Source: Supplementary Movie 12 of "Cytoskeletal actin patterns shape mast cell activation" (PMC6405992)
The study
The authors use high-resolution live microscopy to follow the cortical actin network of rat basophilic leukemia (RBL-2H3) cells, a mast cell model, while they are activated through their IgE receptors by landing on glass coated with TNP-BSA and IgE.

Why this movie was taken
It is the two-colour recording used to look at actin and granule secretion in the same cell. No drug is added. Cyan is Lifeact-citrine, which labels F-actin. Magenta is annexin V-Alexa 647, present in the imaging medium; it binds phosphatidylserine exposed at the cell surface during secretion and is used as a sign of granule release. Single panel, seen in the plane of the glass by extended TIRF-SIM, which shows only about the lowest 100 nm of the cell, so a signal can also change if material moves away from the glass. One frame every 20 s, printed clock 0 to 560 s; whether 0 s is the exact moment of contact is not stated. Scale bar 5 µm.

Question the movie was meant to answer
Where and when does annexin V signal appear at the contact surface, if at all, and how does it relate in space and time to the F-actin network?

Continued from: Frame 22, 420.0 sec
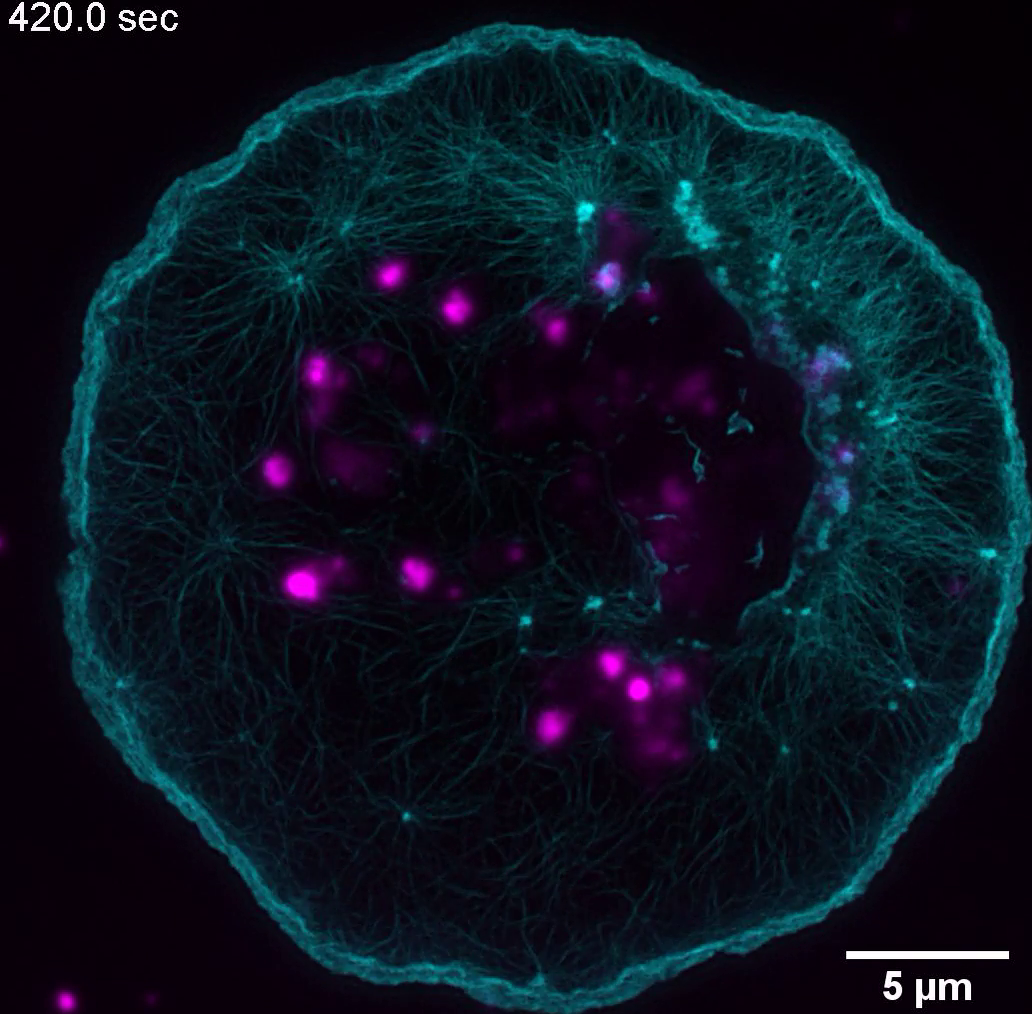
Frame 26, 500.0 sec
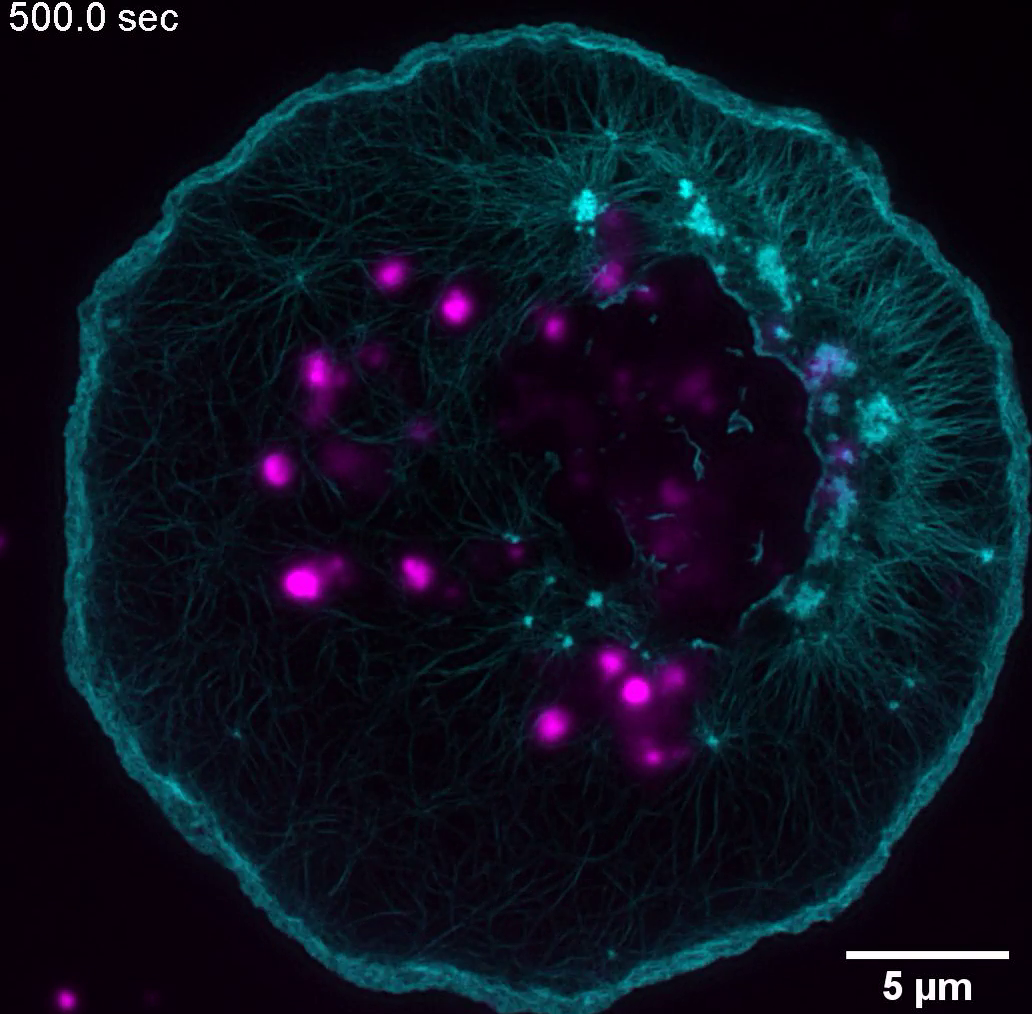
The cell is now concentrating actin into large clusters around the cleared zone while annexin V still gains at labelled sites. Loose puncta in the adjacent lamella gather and grow over 40–80 s into compact clusters, and the filaments running from them to the margin become straighter and more bundled. Small dense puncta also collect at the zone's lower border. Arp2/3-driven nucleation is the likely cause, since such clusters carry Arp2/3 but little myosin-II in companion recordings of other RBL cells. Myosin pulling on the straightened filaments is possible but not shown. The lamella opposite continues to thin, so assembly is becoming one-sided.

The depleted centre regains fine filaments, while a pocket beside the cleared zone loses its sparse ones; the thin border on that central side fades and the zone extends past it.

Several annexin V spots brighten by another tenth to a fifth, and the brightest reach the limit of the display, so further gain in those cannot be read. Within the labelled patch near the lower lamella, a diffuse area sharpens into a bright spot by 480–500 s, either late release or concentration of already exposed membrane. At the zone's upper border, actin over the labelled spot largely disappears by 500 s while annexin V drops only about a fifth, so that actin episode did not complete membrane retrieval.

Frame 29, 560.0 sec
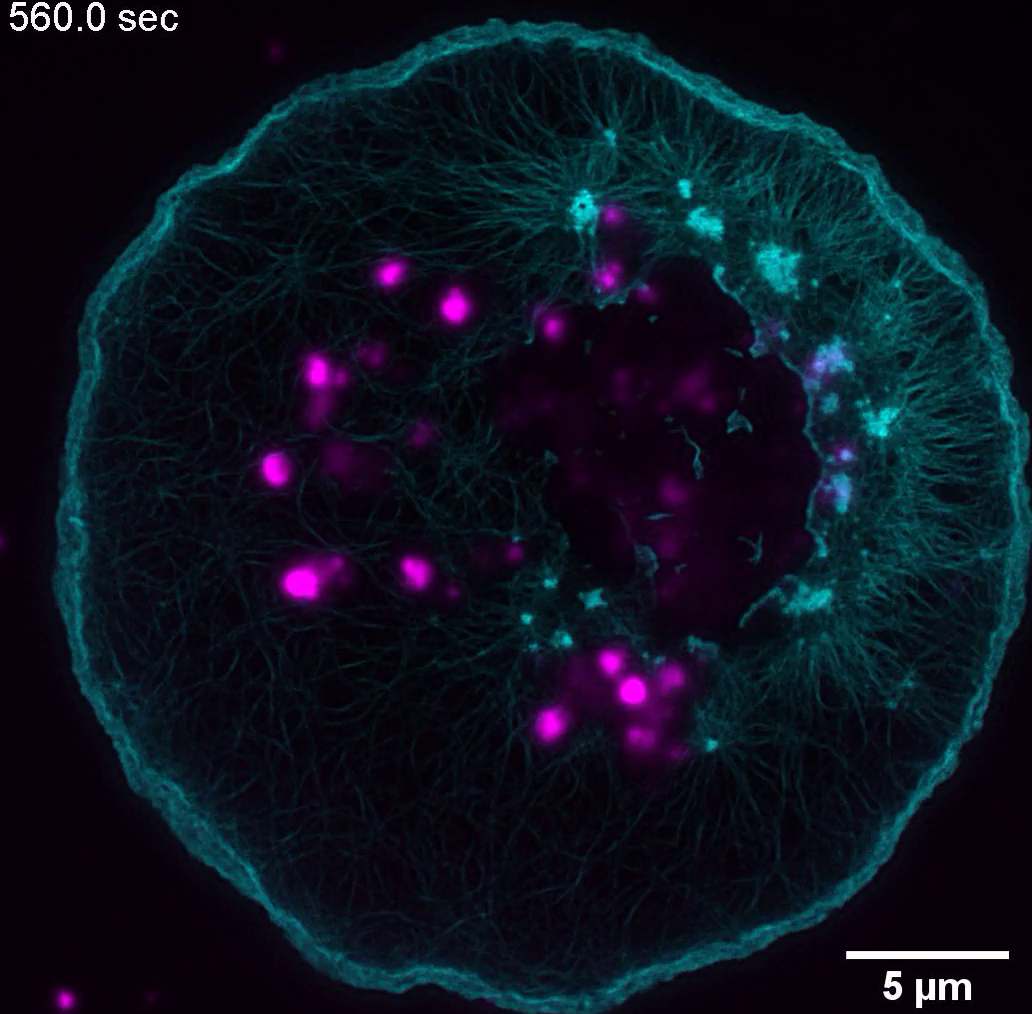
The cell keeps rearranging its cortical actin while the set of annexin V sites stays largely fixed. In the lamella beside the cleared zone, one large cluster grows rounder while its neighbour shrinks to a small wedge, and an actin clump at the zone's border disperses by 540 s, leaving the border ragged there. Rebuilding along this edge is therefore reversible. Fine filaments thicken into a mesh in the depleted centre, yet the cleared zone stays open with its remnants nearly stationary, so recovery is regional, perhaps reflecting local differences in actin nucleation.

Total annexin V signal levels off, though some spots still brighten slightly and others are too bright for the display to show a gain. Spots remain whether bare, among returning filaments or overlapped by actin. A diffuse patch beside an upper cluster sharpens into a spot, while the late spot near the lower lamella fades as labelled foci nearby rearrange. Redistribution of exposed membrane thus seems likelier for both than fresh fusion.

Overall, annexin V mostly appeared in actin-poor areas, often clearly after clearing, then built up for minutes at the same sites, with actin often returning later. This supports a permissive role for clearing without proving it causes release.

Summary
The cell is a mast-cell model whose IgE receptors are cross-linked by antigen on the glass, which in mast cells generally drives both actin remodelling and granule fusion. From 0 to 80 s its contact spread from about 20 to 27.5 µm behind a broad, dense actin margin, while the interior network lost foci and opened actin-poor gaps. By 120 s off-centre gaps had merged into one large cleared zone, and by 260 s actin-poor areas totalled about 105 µm².

Annexin V first appeared beneath the interior at 20–40 s. Most sites opened by about 180 s, but many went on brightening for minutes: over 40% of the total increase came after 260 s, and the rise levelled off only near 500 s. Spreading had nearly ended, near 30 µm, by 260 s, and the marginal actin narrowed to a thin band, probably as branched assembly declined. Afterwards the cell rebuilt cortex regionally. Actin clusters with radial filaments assembled and turned over beside the cleared zone, the opposite lamella thinned, and from 420 s fine filaments re-entered the depleted centre. The large cleared zone stayed open to 560 s.

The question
Partly answered. Annexin V appears from 20–40 s beneath the interior, mostly in actin-poor areas, with little in the outer lamella apart from spots already stuck to the glass. At 20 of 24 interior sites measured, local actin was below half its starting level when annexin V appeared, and at 17 the strong actin loss came at least one frame earlier (frames at 20 and 80 s are soft). Signal then built up gradually at fixed sites. Much cleared area gained only a weak haze, so clearing looks permissive, not sufficient. Actin later overlapped already labelled membrane (260–420 s), so late overlap does not show release through intact cortex. Causality stays open: there is one cell, no perturbation, 20 s sampling, possible delay in probe access, and annexin V is an indirect marker of fusion.

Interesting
1. Several branched actin remnants in the cleared zone hold their positions from about 120 to 560 s, changing shape only slowly, while surrounding actin remodels. They could be stabilised filaments anchored to adherent membrane, or be renewed by local nucleators: in a companion recording of another cell, an actin-poor interior is full of Arp2/3 puncta. Their persistence is clear; the mechanism is a guess. FRAP of actin and acute latrunculin would separate stable filaments from steady turnover.

2. Actin clusters with radial filaments concentrate beside the cleared zone, and some lose their cores while their filaments remain. They resemble self-organised asters, which in HeLa cells depend on Arp2/3 rather than myosin and did not resemble podosomes [PMC5316839]; companion RBL recordings show Arp2/3 in such clusters and little myosin-II. Confidence is good for Arp2/3-rich foci, low for what they do. Inhibiting Arp2/3 and imaging vinculin would test nucleation and adhesion.

3. Annexin V patches brighten for minutes at fixed sites, even where actin gathers and disperses (420–500 s), while a spot on bare glass slowly dims, so detector drift is unlikely. Granules may fuse repeatedly at one place, annexin V may bind slowly, or a calcium-activated scramblase such as TMEM16F [PMC6345885] may expose phosphatidylserine without fusion. The gradual gain is clear, the cause uncertain. Granule pHluorin plus a membrane dye, with annexin V added late, would distinguish these.

